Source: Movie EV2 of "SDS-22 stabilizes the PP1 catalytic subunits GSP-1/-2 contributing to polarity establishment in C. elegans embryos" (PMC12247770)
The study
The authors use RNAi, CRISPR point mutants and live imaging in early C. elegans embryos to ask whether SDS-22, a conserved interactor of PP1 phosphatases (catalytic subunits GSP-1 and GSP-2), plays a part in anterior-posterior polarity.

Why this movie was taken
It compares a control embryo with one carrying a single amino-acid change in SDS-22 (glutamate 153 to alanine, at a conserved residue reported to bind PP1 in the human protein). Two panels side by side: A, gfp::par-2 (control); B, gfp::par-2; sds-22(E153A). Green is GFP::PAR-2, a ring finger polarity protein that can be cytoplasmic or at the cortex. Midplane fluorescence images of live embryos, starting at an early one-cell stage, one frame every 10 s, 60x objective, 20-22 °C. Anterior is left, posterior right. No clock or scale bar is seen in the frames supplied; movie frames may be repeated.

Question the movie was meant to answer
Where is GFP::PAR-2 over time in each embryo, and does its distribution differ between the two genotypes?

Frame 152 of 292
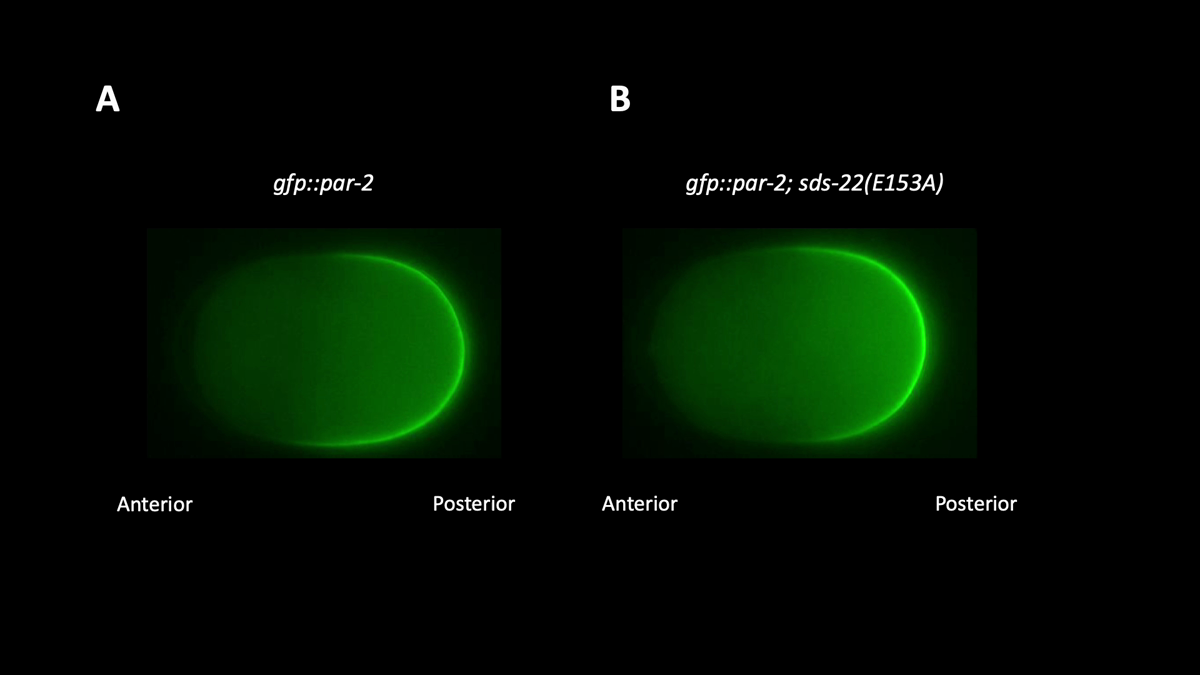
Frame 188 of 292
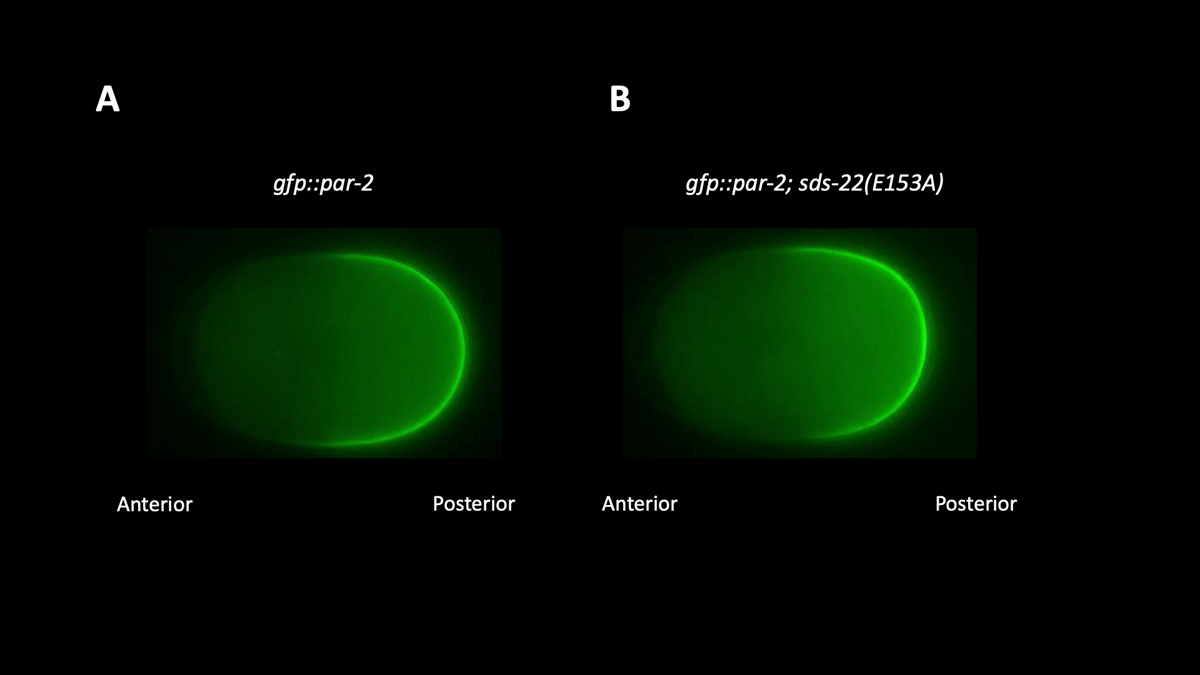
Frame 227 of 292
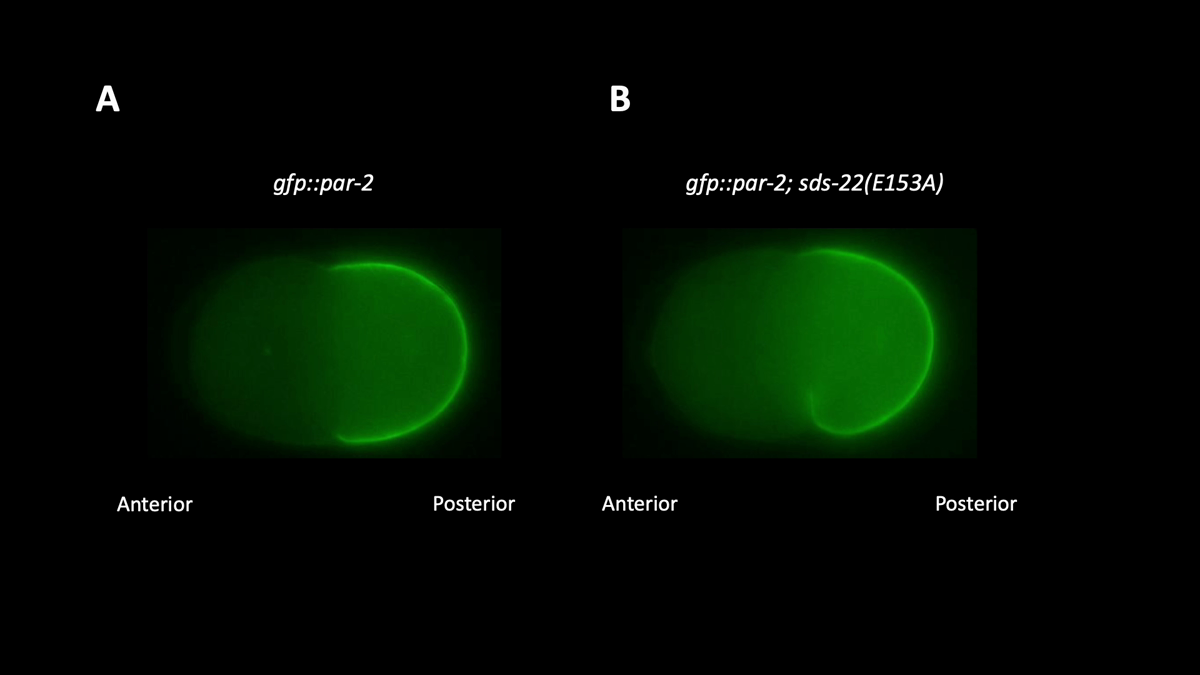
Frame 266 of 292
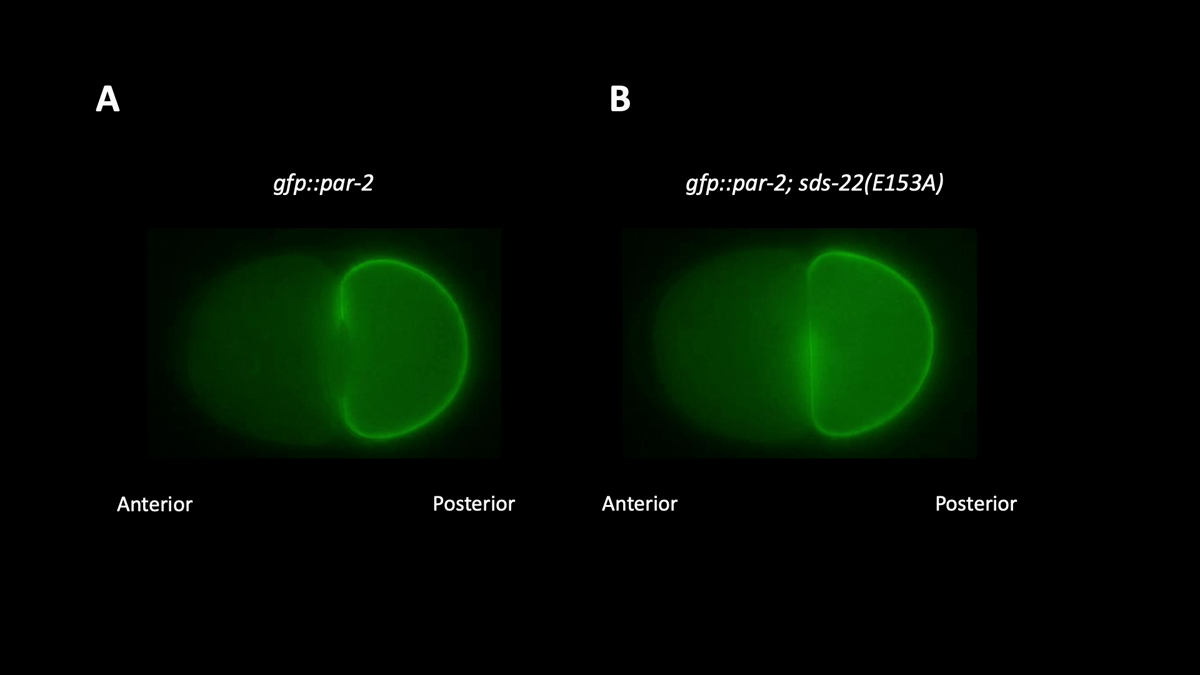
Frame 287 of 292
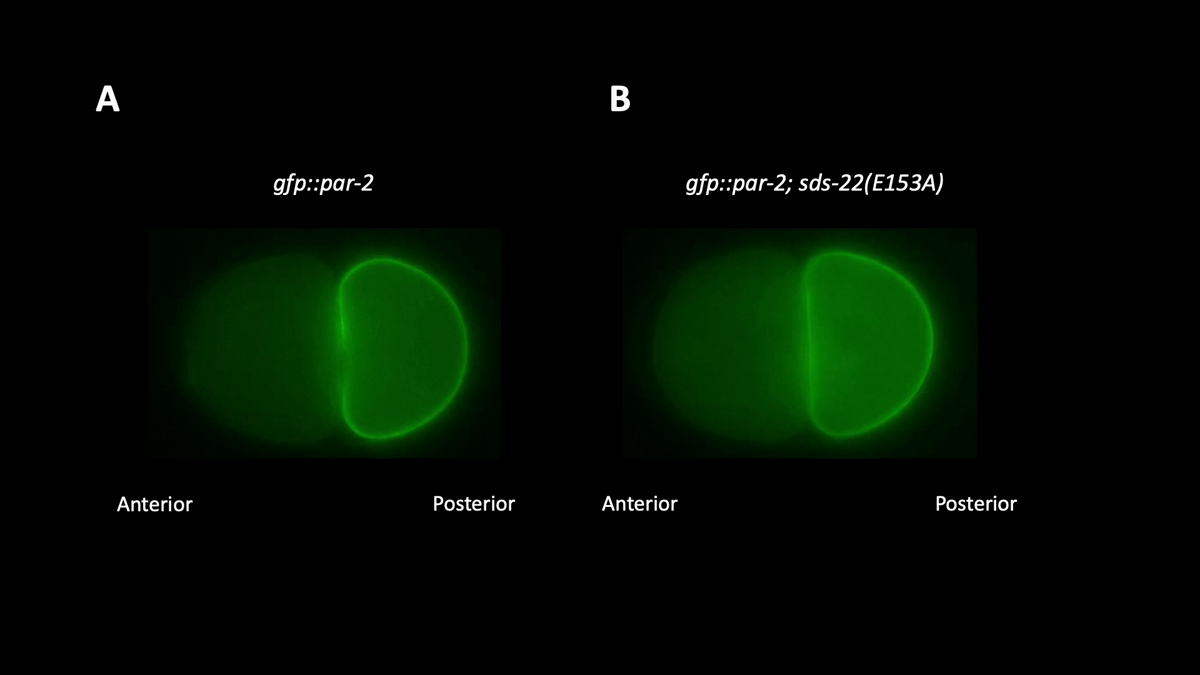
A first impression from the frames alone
A discrete GFP::PAR-2 spot in the anterior cytoplasm, where the anterior spindle pole should be. Seen: a compact spot, faint at frames 188-197 and clear at frames 213-254, lies close to the long axis of the control and drifts slowly toward the anterior as the furrow forms and ingresses, then fades to a trace. The notes do not mention it. Established: in late mitosis the anterior centrosome lies near this place and moves anteriorly as the spindle elongates, and PAR-2 has been reported to bind microtubules in other work. Inference: a little PAR-2 may collect at the anterior centrosome or its dense aster, in the half of the cell where the cortex excludes PAR-2. A matching posterior spot could be hidden by the brighter posterior background. A single autofluorescent granule or aggregate carried by cytoplasmic flow is the main alternative.

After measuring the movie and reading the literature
One moving dot, likely at a spindle pole
In one of eight worm embryos examined, a dot of fluorescence from the tagged "rear-end" protein PAR-2 appears in the front half where a spindle pole should be and rocks like one, but no marker shows that it is a centrosome or that the protein belongs there.

The tests that would settle this finding, a centrosome marker, a no-GFP control and z-stacks, cannot be run on these movies. The one that can, repetition, went against a general claim: the anterior dot occurs in 1 of 8 embryos. Artificial dots added to the other seven were recovered in all of them at 35% contrast and in six at 20%, so an equally bright dot in focus would have been found.

In the embryo that has it, the dot is real. The control's anterior cytoplasm is dim and even; from frame 183 a dot about 1 um wide stands out, brightest at frames 236-240 (z 18, usual background maxima 3-5), and fades after frame 260. No earlier window of the same embryo comes close (z 9.0 against at most 4.0 in 16 windows).

It behaves like something at the anterior spindle pole. It drifts 5-6 um towards the anterior. In five successive acquisitions before furrowing it lies on alternating sides of the midline, by about 1.5 um, while the embryo stays still. The signal in those frames is weak, and 10 s sampling gives no period. Opposite it, equally far from the furrow (-73 and +73 px), is a faint patch elongated across the axis, as expected of the posterior centrosome, which flattens while the anterior one stays round (PMC13643532). The mutant has the same patch at +69 px (z 5.5, none of 13 null windows as high). The control's patch passed one z test (5.5) and failed the other (3.3, 6 of 16 null windows as high), though its amplitude exceeded every null window. The patch is therefore in 2 of 8 embryos, with the control's less secure.

What is seen is position and motion. What is untested is identity and cause. For this one embryo I put a pole position at 75-80%. Given 1 of 8, a particle held at the pole is likelier (about 50%) than regular centrosomal PAR-2 (about 25%); a free granule is about 20%. The posterior patch may simply be soluble protein in an organelle-poor zone.

The source paper uses this movie for PAR-2 domain size at pronuclear meeting. Figs 1, 3, 4, 5, 6 and EV3 do not show the dot. The nearest opened paper, PMC11294563, describes PAR-2 binding to centrosomal microtubules at establishment and a forced PAR-2 dimer gathering near centrosomes on endosomes. What is left as new is a dot in anaphase-telophase, with wild-type-sequence GFP::PAR-2, in one embryo. Motegi 2011 could not be opened.

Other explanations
1. Particle at the pole (PAR-2 aggregate, endosome, autofluorescent granule). For: single, compact, flickering, 1 of 8 embryos; forced-dimer PAR-2 gathers near centrosomes and partly overlaps RAB-7/RAB-5 (PMC11294563). Against: that is a mutant dimer; nothing here identifies the material. About 50%.
2. Regular centrosomal PAR-2. For: pole-like motion, posterior patch in 2 of 8 embryos, PAR-2 reported to bind centrosomal microtubules at establishment. Against: anterior dot in 1 of 8 with good sensitivity. About 25%.
3. Granule drifting freely. For: other transient dots exist, including one near this position in the EV1 control. Against: side-to-side displacement of about 1.5 um per 10 s with a still midline; opposite posterior patch. About 20%.
4. Organelle-poor zone raising soluble signal. For: suits the broad posterior patch. Against: does not suit a roughly 1 um dot at +50%; the pkc-3 embryo in EV1 has a darker, not brighter, spindle zone. Small for the dot; open for the patch.
5. Noise or codec artefact. Against: z up to 18, seen in raw frames, 0 of 16 null windows as high. Under 2%.
6. Genotype effect of E153A. One embryo each; the six other embryos, one of them another gfp::par-2 control, lack the dot too. Under 3%.

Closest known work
Nearest opened: PMC11294563. It states that PAR-2 binding to centrosomal microtubules acts at polarity establishment (citing Motegi 2011), and shows forced-dimer PAR-2(GCN4) gathering near centrosomes on endosomal membranes. Same: PAR-2 near centrosomes. Left as new: a dot with unmodified-sequence GFP::PAR-2 at an anterior pole position in anaphase-telophase, in one embryo.
PMC6417861 (passages): PAR-2 and microtubules from posterior centrosomes, establishment stage.
PMC6451319 (passages): PAR-1::GFP on zygote centrosomes; different protein.
PMC13643532 (opened): spherical anterior and flattened posterior centrosome; SPD-5 marker.
PMC4154684 (passages): microtubules bind and protect PAR-2. PMC3080402 (passages): astral microtubules in maintenance.
Not openable: Motegi 2011 PMC3208083, Calvi 2022 PMC9467853; either could already show it.

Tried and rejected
Noise or codec artefact: rejected. Embryo drift as the source of the rocking: rejected, midline moves under 1 px. Repeats in six other embryos by single-frame detection, stacks and null windows: none convincing; injection shows this is not from lack of sensitivity to an equally bright in-focus dot. Mutant anterior dot: not found; the earlier box in a check included the anterior rim and was replaced. Early mutant posterior and o3pkcE single-frame outputs were contaminated by cortex or saturation and not used. Posterior rocking was too noisy to measure. Lowered since the first version: position 85% to 75-80%, regular enrichment 35-40% to about 25%, novel case 0.3 to 0.2.

